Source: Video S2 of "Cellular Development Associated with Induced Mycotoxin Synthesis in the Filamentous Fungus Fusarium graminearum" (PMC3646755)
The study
The authors tag proteins of the trichothecene toxin pathway with fluorescent proteins and image living cells to learn where in the cell the toxin is made and handled.

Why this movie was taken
To view two tagged proteins together in the same living cells. Strain PH-1Tri4::RFP/Tri12::GFPB, grown 36 h in liquid medium that induces trichothecene synthesis (TBI), wet mount, spinning disk confocal. Red: Tri4p::RFP, a cytochrome P450 oxygenase acting early in trichothecene synthesis. Green: Tri12p::GFP, a predicted transporter linked to toxin export and tolerance; earlier work placed it in the plasma membrane, small vesicles (about 1 µm) and larger vacuoles. Single panel, red and green overlaid. Arrows A to D mark places the authors want watched. Printed clocks in seconds: upper right for GFP, lower left for RFP, the two about 0.18 s apart; the movie covers about 59 s in 168 frames, so about 0.35 s per frame. Scale bar 10 µm.

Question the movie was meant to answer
How are the green and red structures arranged, and how does each behave over time, alone and relative to the other?

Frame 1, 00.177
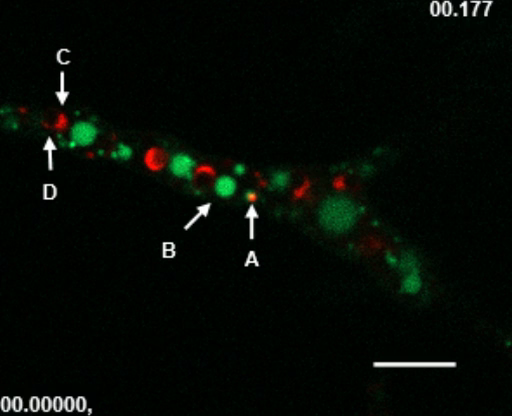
This hypha of *Fusarium graminearum*, induced to make trichothecenes, appears to keep an early biosynthetic enzyme and a predicted toxin transporter in largely separate compartments. In the known pathway, a terpene cyclase makes trichodiene, Tri4p oxygenates it repeatedly, and later enzymes finish the toxin. Tri12p is thought to help export it, perhaps through vesicles and vacuoles as well as at the plasma membrane. The movie asks whether these compartments stay apart, touch or exchange material.

Tri12p::GFP fills round vacuoles about 2.4–4.5 µm across and also marks scattered vesicles near 1 µm or smaller, while the plasma membrane is barely visible. Because a transporter should sit in membrane, the filled lumens may hold degraded protein, as others have proposed (PMC4321598). Tri4p::RFP marks bodies about 3 µm across, some as crescents around a dim round interior (B, and fainter at D). In other induced cells, Tri4p sits in endoplasmic reticulum (ER) thickened into crescents and spheres around nuclei, with stacked membrane usually on one side of the nucleus, and in smaller ovoids elsewhere (PMC5347122). The bodies here, known as toxisomes, are therefore probably ER, and each dim interior is probably a nucleus. They alternate with Tri12p vacuoles along the hypha, closely apposed but distinct.

At A, a small spot carries both signals, slightly offset. It could be one shared compartment, or a Tri12p vesicle touching a small piece of Tri4p-rich ER; movement during the 0.18 s between exposures could also shift the signals. Whether they travel together should help decide.

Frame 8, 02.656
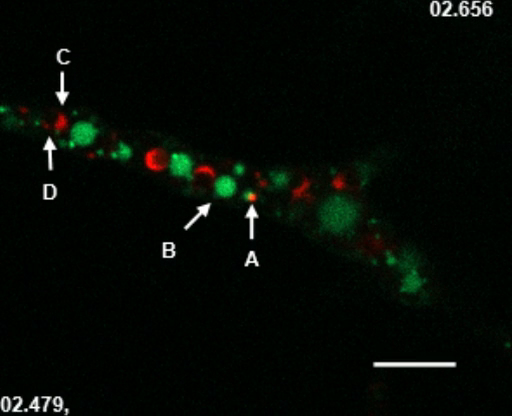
The hypha keeps its large compartments anchored while small Tri12p vesicles move between them, as expected if vesicles are carried by motors or jostled by cytoplasm while larger bodies are held by crowding or tethers. Over about 2.5 s, the Tri12p vacuoles and Tri4p crescents, including B, hold their positions and stay distinct. A bright Tri12p spot on the vacuole between the two brightest Tri4p bodies appears to shift along its edge within the first second, then stay there. It is probably a docked vesicle, but no fusion is visible.

At A, the Tri12p and Tri4p signals remain together and offset in the same direction. Because the pair barely moves, motion between exposures is now a weak explanation; a vesicle attached to a Tri4p-rich ER patch, or one compartment with separate domains, fits better.

At D, the faint Tri4p rim persists and curves toward the brighter body at C, so the two may be parts of one ring around a dim interior, perhaps a nucleus. Tri12p vesicles already visit this ring: one reaches its outer edge at D by about 1.6 s, and a fainter one overlaps C's lower edge from about 1.9 s. C's body takes up no lasting Tri12p signal.

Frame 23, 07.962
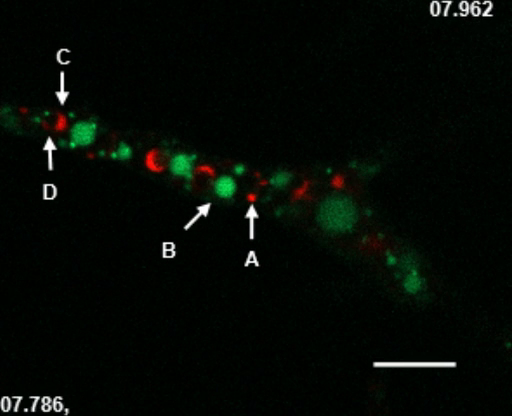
The two markers at A separate, so the contact there was between two distinct compartments rather than one compartment with two domains. The Tri12p::GFP vesicle shifts outward on the Tri4p::RFP spot at 3–4 s, swings back over it from about 4.4 s, and still overlaps it at 5.8 s. At 6.2 s it is leaving; it passes through the gap as a blur and reaches the edge of the vacuole near B by 7.3 s, nearly 2 µm in about 1 s. That quick, directed departure after a long pause suggests release from a tether followed by motor transport. In other work, motility of Tri12p vesicles depends on filamentous actin (PMC5794197), although cytoplasmic jostling is not excluded here. By 7.96 s the vesicle is no longer distinct: it may have fused with the vacuole or left the focal plane. The Tri4p spot stays put, with no obvious transfer of either marker.

The large bodies remain anchored, and B's crescent keeps its orientation. The faint Tri4p rim still joins C and D, supporting one body. A Tri12p vesicle takes up a place beside the dim interior there, at the side away from D's rim, by about 4.4 s and holds it.

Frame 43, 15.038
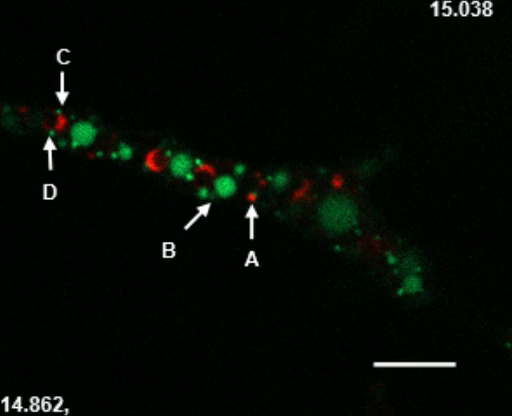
Tri12p vesicles now gather around the Tri4p bodies and move along their edges without taking up visible Tri4p, which favours brief contact between compartments over merging. The vesicle lost near B at 8 s was probably out of focus rather than fused, because a Tri12p spot is back at the same edge of the vacuole by 8.3 s and comes and goes there until about 11.5 s. A hazy Tri12p patch also appears on the side of the vacuole facing the arrow at B from about 9 s. By 14 s a clear vesicle of about 1 µm has formed there, and by 15 s it has moved off the vacuole to the dim side of the Tri4p body, opposite the crescent. It may be the vesicle that came from A, rolled around the vacuole, but its identity is uncertain.

Two more Tri12p spots sit where the neighbouring vacuole meets B's body. Around the ring joining C and D, one vesicle slides to C's upper end by about 14.7 s, while another reaches D near 12 s and moves around the rim toward C's lower end.

At A, a dimmer Tri12p spot arrives at about 12.2 s and settles about 0.5 µm from the centre of the stationary Tri4p spot, on the flank opposite the first vesicle. The large bodies stay anchored, so the vesicles make the contacts.

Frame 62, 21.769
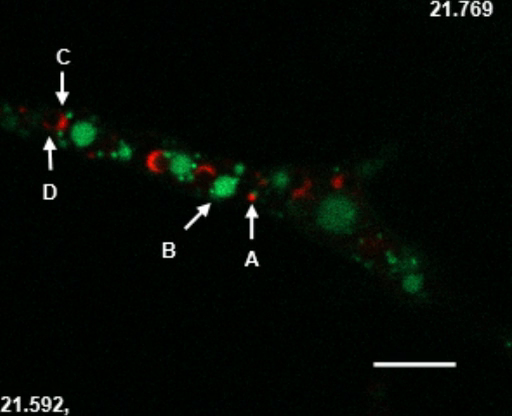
The Tri12p vesicle at B shuttles between the Tri4p body and the neighbouring Tri12p vacuole, then disappears as a distinct body against the vacuole. It touches the vacuole by 17.2 s, is separate again at 18.6 s, and by 19.6 s is gone, while the vacuole has lengthened toward the place it occupied. The first contact therefore did not commit it to fusion. The vacuole then becomes irregular and its apparent diameter grows from about 2.4 to 2.7 µm. Fusion is possible, but the contents of a 1 µm vesicle would widen it by only about 3%, so vesicles docked over, under or beside it explain the change better. Small bulges at both ends fit that reading.

B's Tri4p crescent keeps its place and gains no visible Tri12p, so any merging is between Tri12p compartments. At C, Tri12p vesicles sit at both ends of the Tri4p body: one at the upper end moves over the body at about 21.1–21.4 s and then off it, while the one that came around from D settles under C by about 17.9 s.

At A, the dim Tri12p spot stays against the Tri4p spot throughout the interval, a contact now lasting more than 9 s. That persistence is hard to ascribe to a chance passage and suggests some attachment.

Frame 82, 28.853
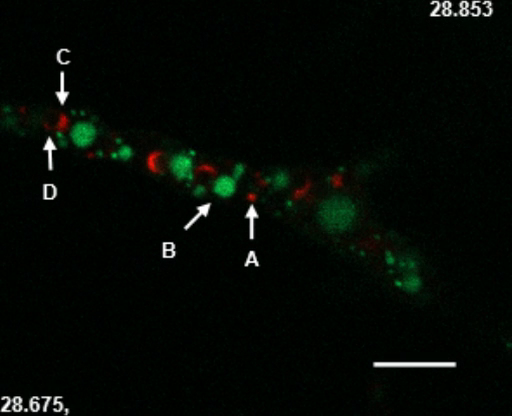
A Tri12p vesicle reappears beside B and weakens the case for fusion. The vacuole there, irregular at 21.8 s, is nearly round by 26.4 s, bulges again on the side away from A at 27.8 s, and by 28.9 s is round with a separate vesicle of about 1 µm next to it, below the Tri4p crescent. As it rounds up, its apparent diameter falls from about 2.7 to 2.5 µm. The vesicle that vanished at 19.6 s may therefore have lain over or under the vacuole without fusing. Fusion followed by budding would look similar, but the repeated appearance of a similar-sized vesicle favours docking and rolling around the surface.

On the vacuole's opposite side, a small Tri12p spot leaves its edge and reaches a neighbouring vesicle by 25.3 s. That vesicle is elongated at 28.9 s, either two joined vesicles or a short tubule.

At A, the Tri12p contact that began near 12 s ends just after 25 s: the spot moves about 1 µm off, leaving the Tri4p spot in place. Under C, by contrast, a Tri12p vesicle stays beside the Tri4p body through the whole interval. The crescents hold still and gain no visible Tri12p, so contacts range from passing to lasting, all without detectable mixing.

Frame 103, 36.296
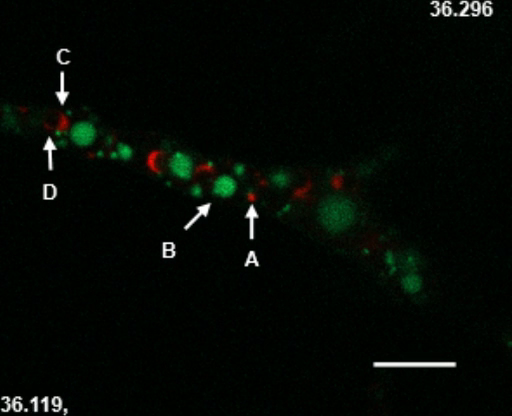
Small Tri12p vesicles keep visiting the Tri4p bodies without merging with them. At A, a Tri12p spot returns by about 31 s but hovers roughly 1 µm from the stationary Tri4p spot, with a gap between them; only at about 36 s does faint Tri12p close to 0.5–0.7 µm. Most of this visit is therefore proximity rather than contact, and needs no tether.

At B, the vesicle below the crescent repeats its earlier disappearance. It dims, meets the vacuole at 31 s, is lost against it until 32 s while the vacuole looks irregular, and is separate and sharp again by 33.1 s. A second vanishing and return strengthens docking or passage out of focus over fusion. Another Tri12p spot lies outside B's crescent by about 31 s and touches its outer face at 36 s. On the vacuole's far side, the elongated Tri12p structure resolves into a round vesicle, favouring two touching vesicles over a tubule.

At C, a Tri12p vesicle overlaps the upper edge of the Tri4p body at 33.8–34.5 s, then shows apart from it, more like passing over the surface than fusing. The vesicle under C is still docked, after about 18 s. The faint rim continues to join C and D around a dim interior, and the large compartments stay anchored.

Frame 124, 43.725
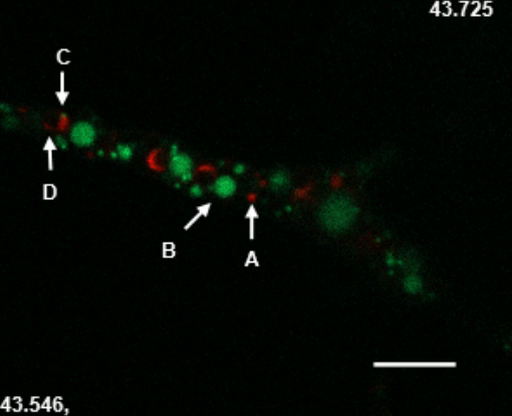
Tri12p vesicles continue to dock at the large compartments and leave them, and B shows one such visit. A small bulge forms on B's vacuole, on the side facing the neighbouring vesicle, by 37.7 s. It sharpens into a bright spot at 39.8–41.3 s, slides along the vacuole's edge, and is gone by 42.7 s, leaving the vacuole round. The spot could have fused, since it is too small to swell the vacuole visibly, but slipping out of focus is just as likely. The 1 µm vesicle beside it remains separate.

B's Tri4p body shows a faint rim continuing from its crescent around the dim interior, as expected of a nuclear envelope with extra stacked ER on one side. The Tri12p spot on its outer face has left without visible transfer. All Tri4p bodies have by now dimmed together to about half their starting signal, which points to bleaching rather than loss of enzyme at any contact.

At A, the faint Tri12p contact is lost by 37.7 s while the Tri4p spot stays. At C, one vesicle crosses the upper edge at 40.5 s, lies over the dim interior, and is back on that edge from about 42.3 s, perhaps above or below the body. The vesicle under C, docked since about 18 s, is gone by 43.7 s, so even this longest contact is reversible.

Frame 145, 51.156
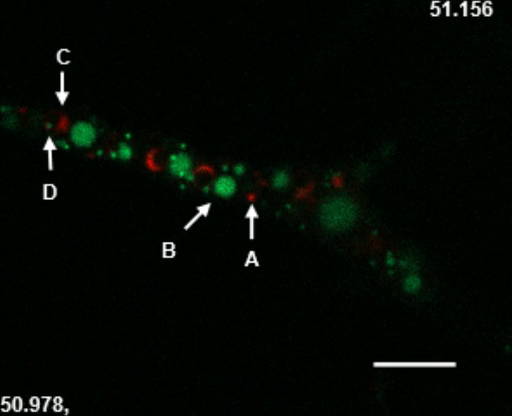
The vesicle population keeps turning over around anchored compartments, and one Tri12p vesicle crosses a whole Tri4p body. From C's upper edge it slides over the dim interior toward D, about 2 µm in 6 s, and reaches D's faint rim by about 49.7 s, where it stays. It dims while crossing, as a vesicle passing above or below the focal plane over a nucleus would. At roughly 0.3 µm/s, it is far slower than the quick departure from A, which suggests sliding along a surface; its path and continuous contact favour one vesicle over a loss at C and a new arrival at D.

B loses its most persistent Tri12p visitor. The 1 µm vesicle there stretches toward the vacuole, or splits into two touching parts, by 44.8 s; from 46.2 s only a small, faint Tri12p spot remains in the gap. It may have fused in part or left focus. The vacuole's diameter stays near 2.4 µm, but a vesicle this size would add only about 3%, so this does not decide.

Between C and the brightest crescent, a Tri12p body grows a bump by 48.7 s and a separate small spot stands clear by 51.2 s, either a budding vesicle or a docked one leaving. Bright spots also shift across the vacuole between the crescents, probably vesicles on its surface.

At A, very faint Tri12p signal overlaps the Tri4p spot at about 48–49.4 s, probably an out-of-focus vesicle, then disappears. The crescents gain no visible Tri12p.

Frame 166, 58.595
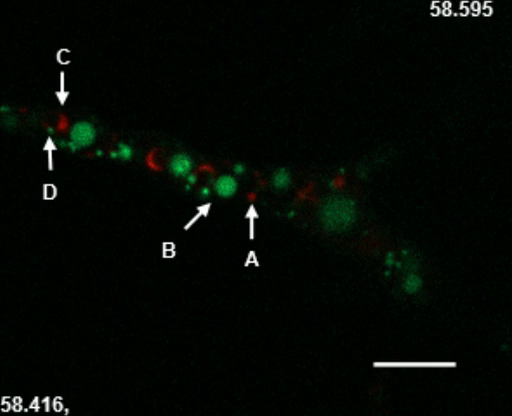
Tri12p compartments at B briefly form a bridge along the Tri4p body, showing how closely the two systems can pack without visibly mixing. By 52.6 s an elongated Tri12p structure spans the gap beside the vacuole; by 54–54.7 s it is a beaded chain curving around the body's dim side, opposite the Tri4p crescent, as if following the surface of a nucleus. It then shortens to a patch and, by 58.6 s, a compact spot of about 1 µm or less, separate from the vacuole. The beads favour touching vesicles that dispersed, although a transient tubule that retracted or broke is possible. Its appearance weakens my suggestion that B had lost its visitor: that vesicle may simply have left focus, though its identity is uncertain.

Between C and the brightest crescent, the small Tri12p spot returns to its parent-like body by 57.5 s, favouring reversible docking over budding. The vesicle that crossed from C stays at D, sliding along the rim to its lower side by 53.6 s, while A's Tri4p spot stays alone. Over the minute, mobile Tri12p vesicles repeatedly contact anchored Tri4p bodies without detectable marker exchange; toxin transfer itself remains untested here.

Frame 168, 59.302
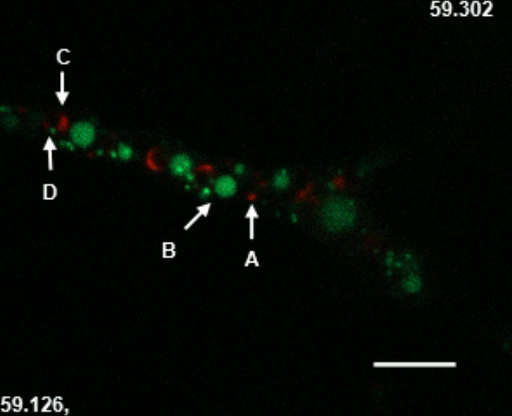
The hypha ends the movie in the same state: anchored Tri4p bodies and Tri12p vacuoles, with small Tri12p vesicles shifting around them. In 0.7 s, the Tri12p compartment at B blurs and broadens, then shows a compact bright spot with a fainter flank. Such a quick reversal fits touching vesicles, or one vesicle turning or shifting in focus, and shows no fusion with the nearby vacuole. The vesicle beside the vacuole between the crescents briefly looks joined to it, and a bright spot then lies at that edge; this is probably docking, because the join is too brief and close to the resolution limit to establish fusion.

Beyond A, a free Tri12p vesicle moves about 0.6 µm, within reach of either motor transport or cytoplasmic jostling. A's Tri4p spot remains unaccompanied, and the crescents keep their places without visible Tri12p. The two proteins therefore remain in neighbouring but distinct compartments, with Tri12p vesicles making the mobile contacts.

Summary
This toxin-induced hypha keeps an early biosynthetic enzyme and a predicted exporter in neighbouring but separate compartments, linked by moving vesicles. Tri4p::RFP marks bodies about 3 µm across, crescents with faint rims around a dim interior. They match the toxisomes described elsewhere: ER remodelled around nuclei, with smaller pieces in the cytoplasm (PMC5347122). Tri12p::GFP fills vacuoles of 2.4–4.5 µm and marks vesicles near 1 µm or smaller. The large compartments stay anchored for 59 s. The vesicles dock, slide and leave; elsewhere their motility depends on actin (PMC5794197).

At A, a Tri12p vesicle rests on a Tri4p spot until about 6 s, then moves nearly 2 µm to B's vacuole in about 1 s. A dimmer one stays from about 12 to 25 s, and faint contacts follow near 36–37 and 48–49 s. At B, a vesicle disappears against the vacuole at 19.6 and 31.3 s, but a similar one returns each time. At C, one vesicle stays docked from about 18 to 43 s; another slides from C to D between 44 and 50 s. A beaded Tri12p chain curves along B's body at 54 s.

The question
The movie answers the question partly. Arrangement is clear: at 0.177, 28.853 and 59.302 s, Tri4p bodies and Tri12p vacuoles lie side by side with distinct signals. Behaviour is also clear in outline: Tri4p bodies and large vacuoles hold position, while Tri12p vesicles move and touch both. A shows this best, with both markers at 0.177 and 21.769 s and Tri4p alone at 7.962 and 51.156 s.

Whether Tri12p vesicles fuse with vacuoles is unresolved, because a single focal plane cannot separate fusion from overlap, and a 1 µm vesicle would widen the vacuole by only about 3%. The absence of detectable marker exchange argues against complete mixing of the proteins, but says nothing about toxin or other small molecules passing at contacts.

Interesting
First, contacts with Tri4p bodies can last: about 22 s in all at A, including 13 s without a break, and about 25 s under C. These could be tethered sites for handing over pathway products. I am confident of the lasting proximity, but not of a tether. Faster two-colour volume imaging, compared with randomised positions, would test whether contacts exceed chance.

Second, Tri4p is uneven around its bodies, probably because stacked ER lies mainly on one side of each nucleus, as electron microscopy has shown in induced cells (PMC5347122). The brightest body changes from a nearly filled disc at 0.177 s to an open crescent by 15 s. Signal saturation and bleaching exaggerate this, but its far side dims faster than other bodies, so it may also turn or shift in focus. Nuclei are not labelled here; a histone tag would confirm the arrangement.

Third, the largest Tri12p vacuole, near the branch, is less than half as bright as smaller ones. Its lumen may be more dilute or acidic, or it may receive less protein. The dimness is clear, but its cause is a guess and could include focus. A pH sensor, an acid-resistant tag and a protease-deficient strain would separate these.

